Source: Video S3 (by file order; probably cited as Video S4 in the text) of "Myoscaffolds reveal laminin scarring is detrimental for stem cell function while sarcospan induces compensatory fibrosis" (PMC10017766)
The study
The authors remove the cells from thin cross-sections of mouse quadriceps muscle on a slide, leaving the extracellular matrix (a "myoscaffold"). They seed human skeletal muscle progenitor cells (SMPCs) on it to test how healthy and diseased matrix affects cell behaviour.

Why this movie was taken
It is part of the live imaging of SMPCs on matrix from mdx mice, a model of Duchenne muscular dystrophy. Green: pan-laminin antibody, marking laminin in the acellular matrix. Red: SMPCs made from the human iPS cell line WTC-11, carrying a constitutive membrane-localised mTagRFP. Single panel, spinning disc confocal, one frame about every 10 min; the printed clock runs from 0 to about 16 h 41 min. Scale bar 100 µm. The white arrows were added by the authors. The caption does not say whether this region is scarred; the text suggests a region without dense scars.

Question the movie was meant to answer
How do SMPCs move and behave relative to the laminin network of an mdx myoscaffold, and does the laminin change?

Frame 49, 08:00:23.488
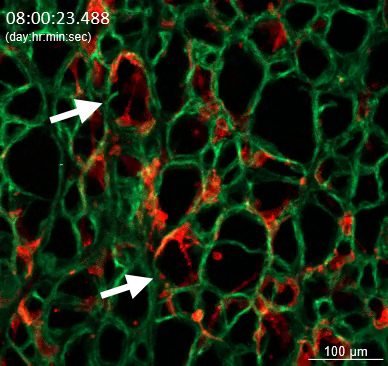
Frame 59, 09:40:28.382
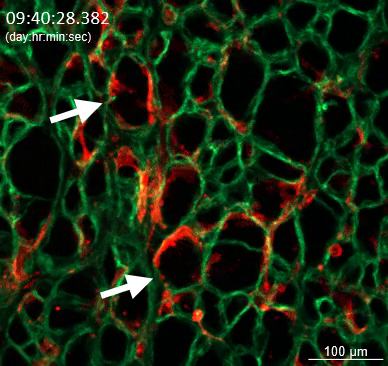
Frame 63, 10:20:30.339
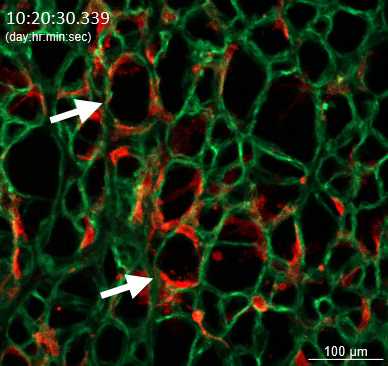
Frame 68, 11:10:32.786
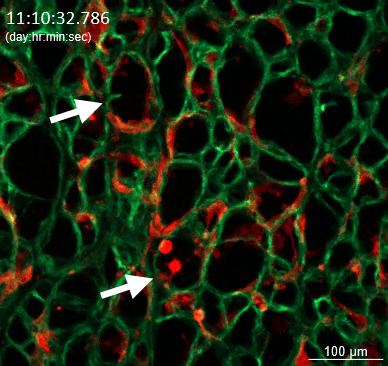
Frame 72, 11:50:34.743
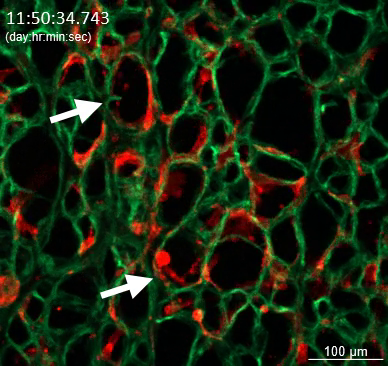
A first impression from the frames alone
Each immobile body disappears about when SMPC membrane returns to it: possible clearance by progenitors. Seen: the narrow-sleeve body is sharp at frame 49, but by frames 52-55 dim membrane fills that lumen and the body is no longer distinct. The central body is isolated at frame 46, meets membrane arriving at the lower corner at frame 49, and is absent when the lumen is bare at frame 80. The septum-sleeve body lasts to about frame 66 and is gone by frames 69-72, with membrane in that sleeve. Inference: SMPCs may engulf, dislodge or merge with the bodies. There are no host macrophages on the slide, so uptake would mean the progenitors clean their own niche. Masking by brighter membrane and simple detachment remain open.

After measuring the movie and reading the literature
Red bodies vanish near cells; clearance not shown
Three round red bodies inside empty muscle-fibre sleeves stop being distinct around the time cell membrane reaches them, but in three different ways, and 3 of 3 bodies that I followed through contact in two companion movies were still there afterwards (usually somewhat dimmer), so clean-up by muscle progenitors is not shown.

The decisive tests for clearance (depth, a second colour, a pH or death dye, inhibitors) cannot be run on this one-colour movie, and I made no formal loss-rate comparison with and without contact.

The coincidence is real but mixed. All 3 named bodies stop being distinct near membrane contact, 2 of 3 for good, and a fourth near (350,214) goes the same way. Their histories differ.

The septum body, about 13 µm wide, appears at frame 4 where a neighbour's dim process had just been. It changes shape repeatedly and is unchanged after a sheet overlaps it at frames 32-34. From frame 66 it moves onto the wall. A process joined to the corner cell, a strand and a shortened dim body follow. I infer that it was stretched or rejoined.

The central body, about 10 µm, buds from wall membrane at frames 21-25. After firm contact at frames 48-49 it stays a bump for at least four frames and is gone by about frame 58. Merging, uptake and dislodging look alike here.

The narrow body is the one case that favours uptake. A spread object rounds up at frames 30-33. A thin process touches it at frames 45-46, and red then falls from about 14,000 to 6,300 by frame 53. It was already fading at frame 49. Bright specks remain, and one appears to travel with a retracting cell at frames 67-68. Collapse, or leaving the focal plane, fits as well. Simple re-spreading fits less well, because lumen red also halves by frame 51.

Of three bodies I followed in companion movies, 3 of 3 outlast contact. One in MOESM3 returns after five visits (last at frames 79-84), typically 130-170 before and 100-126 after. A smaller one there returns at frames 71-73 at about 70-90, against about 130 before; its fate after later visits is unclear. The wild-type one is covered at frames 66-81 and returns at 70-95, against about 90 before. So contact need not remove a body, but survivors often return dimmer, and selective uptake of dying cells is not excluded. MOESM5 was not tested.

Also against me: membrane is rarer around the septum and narrow bodies during their lives (13-14%) than overall (30-38%).

The passages, Fig. 1 and Supplementary Fig. 1 that I read do not discuss body fate. Myoblast uptake of dead cells is published (PMC10684882); only the setting would be new. I judge general clearance not supported, and uptake in the narrow sleeve about 15% likely.

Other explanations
1. Uptake by SMPCs. At most 1 of 3 bodies (narrow) shows a sequence that favours it; about 15% for that body, about 5% as a rule for all three. For: process contact (f45-46) precedes a fall from ~14k to ~6k in ~70 min, and a remnant appears to move with a cell at f67-68. Against: no cup or internal body resolved; the broad membrane arrives after most of the loss; puncta persist ~20 frames.

2. Lysis, deflation or move out of plane of the narrow body: about 50% for that body. For: fading in place with puncta left behind. Against: no death marker or z data, and it starts just as a process touches.

3. Re-spreading of the narrow body within the sleeve: about 20%. For: summed red in the larger box falls little at first (15.7k to 14.1k, f46-49). Against: it reaches 10.9k at f51 in that box, and a second lumen box halves from ~13k to 6.4k (f45-51), so the label is not conserved in view; dim membrane enters separately from above.

4. Masking by brighter membrane. Explains temporary loss in MOESM2 and MOESM3, not the permanent loss of central and narrow bodies.

5. Detachment or dislodging. No body is seen floating free; possible for the narrow remnant at f67-68 and for the central body.

6. Drift, field-wide focus change or bleaching. Disfavoured by registration and persistent fixed spots.

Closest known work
PMC10684882 (opened by keyword), nearest: C2C12 mouse myoblasts take up dead thymocytes, and it cites living C2C12 engulfing apoptotic C2C12. Same: muscle precursor cells as phagocytes. Differs: mouse line, real uptake assay. Left as new: only the setting (human iPS-derived progenitors on acellular mdx matrix, live), and only if uptake were proved.

PMC12897927 (opened by keyword): C2C12 uptake of apoptotic cells and CD47 signalling. Same differences.

PMC6695441 (search abstract only): 21 of 21 normal tissue cell lines phagocytic.

PMC11390485 (search abstract only): hair follicle stem cells clear dying neighbours.

PMC9023195 and PMC11473597 (abstracts only): migrasomes left on retraction fibres and taken up. Similar shed-then-recaptured logic, but 10-13 µm bodies look far too large (my knowledge).

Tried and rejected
- Automatic segmentation of the central body jumped to wall membrane outside f28-38, so that body was read by eye.
- Visit/persistence scoring of 16 fixed spots in the main movie: most persist, but many are small, matrix-associated or continuously ringed. At least two, (137,324) and (18,193), fade for good around membrane visits, and others such as (305,328) dim slowly. Too weak to decide either way.
- The (350,214) body also goes at contact; it fits the first reader but cannot separate uptake, merging and dislodging.
- Formal contact versus no-contact loss rate: not run.
- Field-wide focus loss and bleaching rejected.

